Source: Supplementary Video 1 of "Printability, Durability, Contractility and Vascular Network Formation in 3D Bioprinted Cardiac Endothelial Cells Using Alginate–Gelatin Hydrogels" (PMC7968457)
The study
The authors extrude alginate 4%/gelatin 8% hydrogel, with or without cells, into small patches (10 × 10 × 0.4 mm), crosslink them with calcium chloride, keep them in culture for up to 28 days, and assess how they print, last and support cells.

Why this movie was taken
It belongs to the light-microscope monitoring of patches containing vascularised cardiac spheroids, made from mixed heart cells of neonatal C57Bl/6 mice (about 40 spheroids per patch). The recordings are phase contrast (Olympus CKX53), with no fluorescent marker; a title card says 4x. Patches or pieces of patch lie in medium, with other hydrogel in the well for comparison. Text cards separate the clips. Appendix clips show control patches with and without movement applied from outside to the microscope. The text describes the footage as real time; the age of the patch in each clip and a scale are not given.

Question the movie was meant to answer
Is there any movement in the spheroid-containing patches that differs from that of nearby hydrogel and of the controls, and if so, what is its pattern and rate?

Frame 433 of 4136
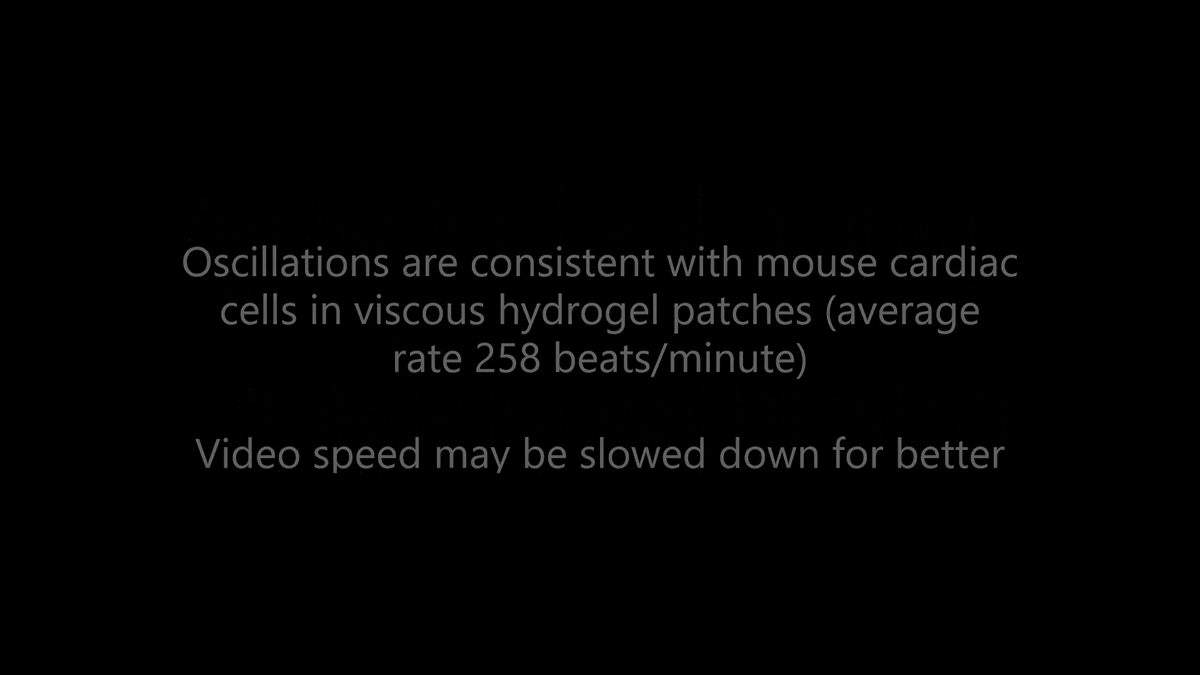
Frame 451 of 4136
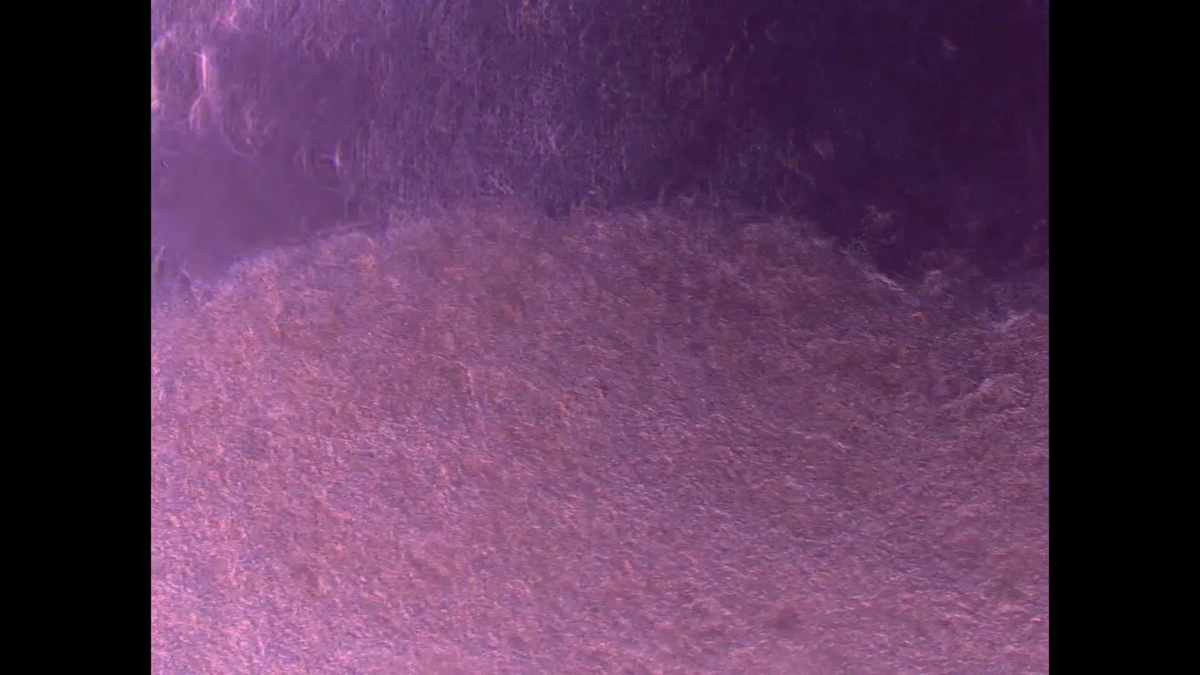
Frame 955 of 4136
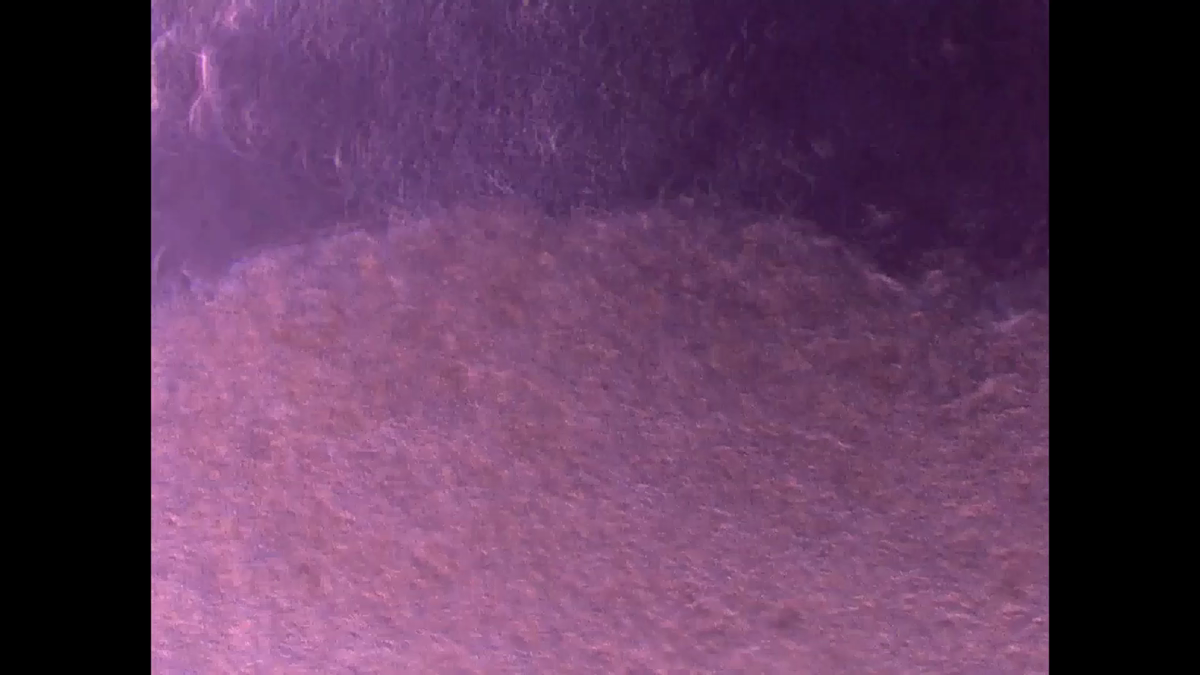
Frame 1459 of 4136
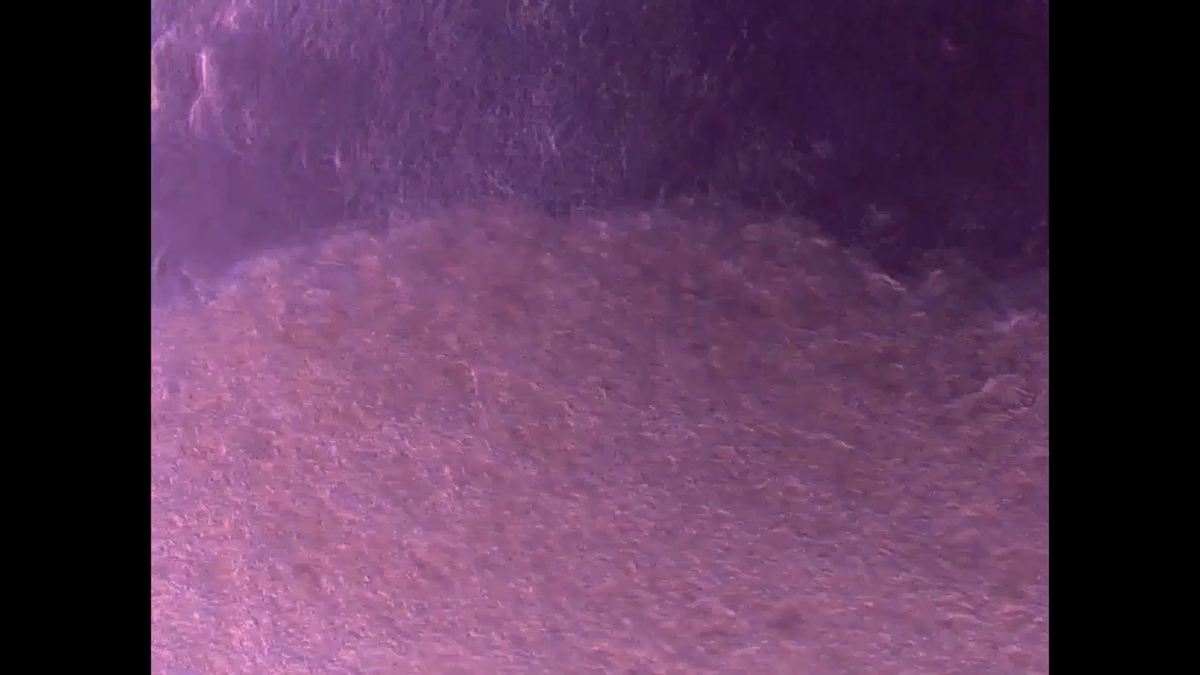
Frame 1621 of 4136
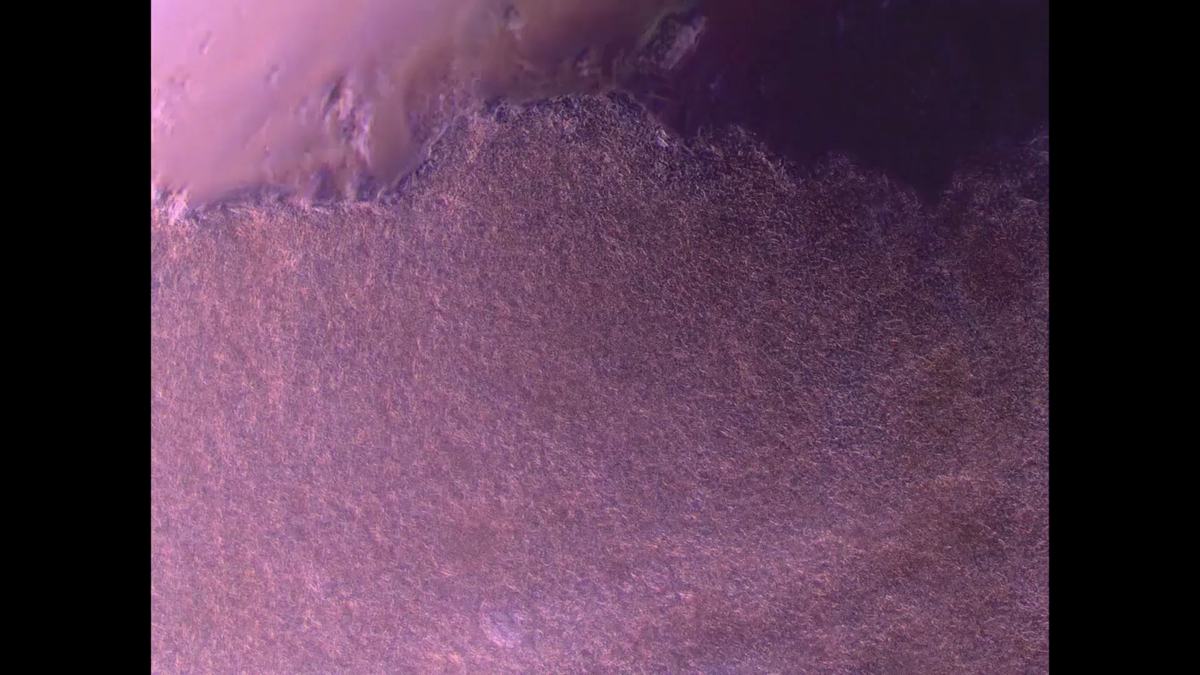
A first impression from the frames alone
Patch A shears parallel to its own edge, and the shear grows with depth. Seen: the gel swings along the line of the margin by about 0.3% of the field width at the edge and 0.5-0.6% deeper in, then returns, while outside material stays fixed. A contraction centre behind a free edge would be expected to pull the margin inward and converge nearby grain. Sideways shear without convergence is not the simple signature of a beating spheroid. It could mean the edge is held (tethered or touching the dish) and a contractile source lies out of field, that layers at different depths slide over each other, or that a soft piece is rocked from outside. A depth-graded shear is also hard to produce by whole-camera shake.

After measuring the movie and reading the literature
Patch "shear" is probably mostly video compression
A floating heart patch really does swing sideways beside still debris, but its apparent shear near the edge all but vanishes in the six crispest large-swing frames below the outermost rim, so video compression is the likelier cause, although a softer or held rim is not excluded.

What speaks against my reading comes first. When I moved one crisp frame as a rigid sheet and compressed it to the film's own typical blur, the false edge gradient was weaker than the real one: 0.82-0.92 at row 267 in simulation, 0.48 in the film. The close match I first relied on came from a blunter setting. Eight fairly sharp frames also remain graded. So compression is likely, not proven, to make most of the shear; I lowered it to about 70%.

The film shows a printed gel patch with mouse heart spheroids moving beside still debris. The sideways motion is real: deep grain in Patch A travels about 4.8 px along the margin (0.55% of picture width) and 0.7 px across it, while outside wisps do not follow. The control patch at rest is still. There is little sign of grain converging on a point.

Over all frames, motion near the edge is 11-67% of that deeper in and levels off by row 408. Three things make me doubt that the gel itself shears. First, in the six sharpest of 68 large-swing frames, 5 of 6 at row 267 and 6 of 6 at rows 314 and 361 move at least 0.8 as far as the deep gel; in the 20 bluntest, only 3, 1 and 2 do. These six come from about three episodes, all leftward, and none reaches 0.8 at row 220. Second, a simulated true shear stays sheared when the picture is sharp (0.22 and 0.40 at rows 267 and 314), so it would not yield those six frames. Third, exactly unchanged blocks become commoner towards the edge, and the crisper Patch B has no wide gradient (1 of 2 patches graded).

A softer or held rim, or still floor material seen through the gel, is not excluded and could add to the effect.

The cause of the swing is untested. The paper calls the patch floating and the still gel as lying on the well floor. A symmetric, nearly rigid swing with no significant rhythm in my samples does not tell beating from rocking; I had every seventh frame and no frame rate, so 258 beats/min is neither confirmed nor refuted. The paper gives a rate counted by eye and no motion map; the figures I opened show none. The uncompressed file and a loose cell-free patch would settle both points.

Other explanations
1) Real shear or a held, softer rim (0.18). For: raw gains; 8 frames of sharpness 6-7 still graded; film is more graded than the matched rigid simulation, lying between rigid and sheared simulations. Against: the sharpest six frames; the sheared simulation falls well below them.
2) Still floor material seen through moving gel, or different depths (0.10). For: still-plus-moving fit is better at y210 (residual 0.118 against 0.129), and could add to compression. Against: more free terms, small gain, no account of the sharpness dependence.
3) Convergence on a contraction centre in the field (<0.05): dux/dx only -0.013 to -0.016 and duy/dy -0.015 to -0.019 per 100 px per px of swing in sharp frames.
Separately, the drive of the swing is undecided between beating and outside rocking or flow. Beating: still neighbours, Patch I still. Rocking: symmetric, near rigid (91-94% translation in sharp frames), no significant rhythm, patch said to float while still gel is on the floor. No loose cell-free control is shown in this film.

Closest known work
PMC7968457 (source, opened): same clip; reports oscillation beside still gel, no motion map. PMC6895104 (opened): nearest for method; displacement, strain and shear maps of beating heart cells with a compressive centre and opposing shear around it; here the sharp frames are mostly translation with no such centre. PMC9254634 (opened): printed gelatin-alginate cardiac spheroids, contractile study left for the future. PMC6224482 (listed only): tracking of moving hearts. What is left as new is only the caution that this clip's edge gradient depends on sharpness; my searches found no paper on that, but they were few.

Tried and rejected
Whole-camera shake: rejected, outside gain about 0. Lag with depth: no lagged correlation in Patch A, but steps of 7 frames hide short lags. Frames with few frozen outside blocks, as presumed refresh frames: gradient remained, which counts against simple freezing. Still-plus-moving fit: small gain, not decisive. Periodicity: no significant line. Amplitude matching: at swings of 1-1.5 px to the left, 7 frames of sharpness >=6 give 0.82 and 0.88 at y267 and y314, against 0.61 and 0.53 in 6 blunt frames; at 1.5-2 px to the right sharp and blunt differ less (0.59 and 0.65 against 0.48 and 0.43; 2 and 9 frames). Light x264 and MPEG-4 1 Mb/s: little false gradient. crf40 lost the motion altogether and later settings stopped with an error. Simulation with camera noise returned no output.

